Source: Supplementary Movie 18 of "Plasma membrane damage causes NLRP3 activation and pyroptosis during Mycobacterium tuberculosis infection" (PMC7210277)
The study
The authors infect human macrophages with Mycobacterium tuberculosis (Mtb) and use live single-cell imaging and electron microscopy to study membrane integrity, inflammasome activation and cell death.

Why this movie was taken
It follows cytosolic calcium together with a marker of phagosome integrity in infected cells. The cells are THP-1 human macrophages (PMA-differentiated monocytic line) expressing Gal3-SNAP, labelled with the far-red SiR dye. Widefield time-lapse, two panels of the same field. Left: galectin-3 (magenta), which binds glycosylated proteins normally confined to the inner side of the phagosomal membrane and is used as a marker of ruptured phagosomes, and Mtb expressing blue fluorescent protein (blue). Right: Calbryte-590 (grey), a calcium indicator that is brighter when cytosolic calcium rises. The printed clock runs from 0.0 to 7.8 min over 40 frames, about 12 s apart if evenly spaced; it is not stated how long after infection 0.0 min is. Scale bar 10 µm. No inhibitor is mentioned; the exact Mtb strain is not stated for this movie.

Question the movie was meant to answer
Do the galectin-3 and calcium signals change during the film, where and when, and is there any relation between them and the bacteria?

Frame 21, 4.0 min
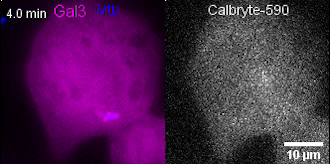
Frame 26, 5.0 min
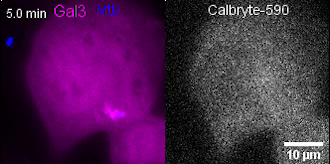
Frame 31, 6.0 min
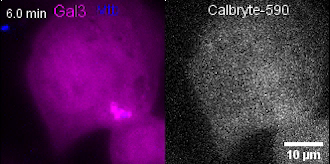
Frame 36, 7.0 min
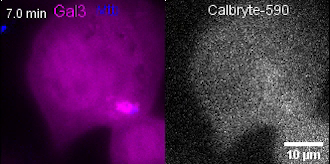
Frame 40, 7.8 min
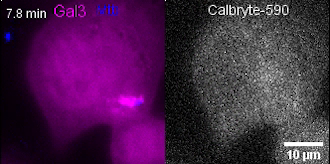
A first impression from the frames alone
Late, weak Calbryte-590 rise at the damage site, and a geometric alternative. Seen: Calbryte-590 brightens weakly at the patch from about 5.4 min, is strongest around 6-7 min and is weaker by 7.8 min while galectin-3 stays. In several frames from 6.0 to 7.0 min it looks less like an isolated spot than the end of a diagonal band running from the juxtanuclear haze toward the neighbour contact. Inference, two readings: a small calcium leak at damaged membrane, trailing the detectable breach by about three minutes and then contained or repaired; or a patch crossing a thicker, organelle-rich band beside the bright neighbour, so that overlap in widefield raises the signal. The second also predicts dimming as the patch moves away from the neighbour, which is what happens. This weakens the calcium reading in the notes but does not exclude it.

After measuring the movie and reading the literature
Calcium-dye spot follows the galectin-3 patch
In one filmed cell, a faint extra signal in the calcium-dye channel sits on and travels with the galectin-3 patch around tuberculosis bacteria; it does not fade relative to its surroundings, and whether it is calcium, dye cross-talk or local dye build-up is untested.

This rests on one galectin-3 event in one cell; no other opened movie pairs Calbryte with galectin-3 (0 of 4). The decisive test, the Calbryte channel in SiR-labelled cells without Calbryte, cannot be run here, and the partial cross-talk tests I could run lean against fixed cross-talk without settling it (31, 36). The cause is therefore untested.

When Mycobacterium tuberculosis ruptures its phagosome, galectin-3 collects on the exposed inner membrane. Does calcium also leak there? The paper says no: Calbryte stays flat at galectin-3 events, whereas ALG-2-marked plasma-membrane damage raises it about 1.7-fold (6, 13). Those traces are means over ROIs drawn around cells (21), so a small spot could be missed.

A spot is seen. The Calbryte channel becomes brighter on the patch than around it by 17.8 grey levels, outside all 127 displaced control tracks (22). It travels with the patch: points on its path are dimmer before and after (11). This argues against a patch crossing a fixed bright band. The whole cell does not brighten (5), as the paper says.

Two parts of the first description fail. The excess does not fade: patch minus ring is 18-23 in frames 29-36 and 18-21 in frames 37-40; the raw dimming comes from a dimmer surround (17). The three-minute delay is not established: half-rise is frame 25.0 (22.0-29.6) against 23.4 for galectin-3, though delays up to seven frames fit nearly as well and galectin-3 is clipped from frame 25 (1, 22).

What remains is a persistent excess shaped like galectin-3 (partial r 0.61-0.71) rather than the bacterium (17), in a roughly constant ratio to the galectin-3 increment (0.24-0.34). A mobile dye should spread from a source (established knowledge), so I favour cross-talk, or dye and cytoplasm gathered with the compartment: about 60% together, inferred.

Measurements against cross-talk: pixelwise gain on the patch is 0.05 in frames 16-24 but 0.30-0.36 later, on unclipped pixels; pooled off-patch gain in frames 29-40 is 0.04 (36). Off-patch windows are noisy, and about a quarter match or exceed the patch, so this does not refute it. It does fit a later added signal, so a calcium microdomain remains possible (about 20-25%). Local calcium near injured lysosomes has been proposed (35), and in Movie 16 ALG-2 follows galectin-3 by about four minutes (23), which the authors place at the plasma membrane. In Movie 17, plasma-membrane damage brightens the whole cell instead (26).

Verdict: a real, unreported local excess in the calcium channel in one event; more likely not calcium than calcium, and unproved either way.

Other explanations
1) Sustained small calcium leak at the patch, about 25%. FOR: local, moves with the patch, strengthens after first galectin-3 recruitment; the change in pixelwise gain between frames 16-24 and 29-40 (36) fits a later added signal better than fixed cross-talk; a local calcium rise near injured lysosomes has been proposed (PMC8986845, 35); in Movie 16 ALG-2 appears at a galectin-3 patch about 4 min later, by eye (23). AGAINST: no resolved lag, no decline against the ring, galectin-3-shaped, no cell-wide rise. In Movie 17 plasma-membrane damage took cell Calbryte from about 106 to 213 (26). In Movie 20 galectin-3 patches are visible for tens of minutes before clear ALG-2, by eye (25).
2) Leak then containment or repair, as first written, about 5%: the apparent fade is a falling surround (17).
3) Patch crossing a STATIC thick band, about 5%: the same points are dimmer before and after (11). It does explain the raw dimming. A band that moves or thickens with the patch is not excluded and is counted under build-up.
4) Noise, below 3%: outside all 127 displaced tracks (22).
5) Bacterial BFP cross-talk, below 2%: no consistent excess on the same bacteria in frames 1-14 (17).

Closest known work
Nearest: PMC7210277 (opened, source): same event type and movie, whole-cell ROIs, no calcium influx at galectin-3 events. Left as new: only an unexplained local excess in 1 event.
PMC8986845 (opened, passages): sterile lysosome injury, BAPTA-sensitive response, proposes a local calcium rise; no Mtb, and no local calcium imaging in the passages read.
PMC6282207 (opened, passages): BAPTA-AM blocks CHMP4A recruitment to LLOMe damage; studies Mtb effectors; no live calcium in the passages read.
PMC7416114 (opened, searched): enterobacterial vacuole damage; the calcium search returned only galectin-3 reference entries.
Not opened, abstracts only: PMC9436306, PMC10907313, PMC7507578, PMC8755444 (membrane repair by calcium/ALG-2/ESCRT or LRRK2).

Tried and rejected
Static band: fixed positions over time (11). Chance: displaced tracks (22). Containment: patch minus ring does not fall (17, 22). Three-minute lag: lag scan and bootstrap, not resolved (22). Clipping as the excuse for high on-patch gain: withdrawn, since unclipped pixels give 0.30-0.36 (36). Cross-talk by off-patch texture: inconclusive, leaning against (31, 36). Minimum Calbryte/galectin-3 ratio, 0.39-0.53, does not bound cross-talk below the patch gain (31). Frame duplication: none (1). Panel misregistration: the best-scoring shifts were 1-3 px, poorly resolved (5). Positive controls: neighbour brightening (17, 22), Movie 17 (26). Movie 17 local patch-ring not used: bacterial tracking was noisy. Movies 15, 16, 20 inspected by eye only (23-25).

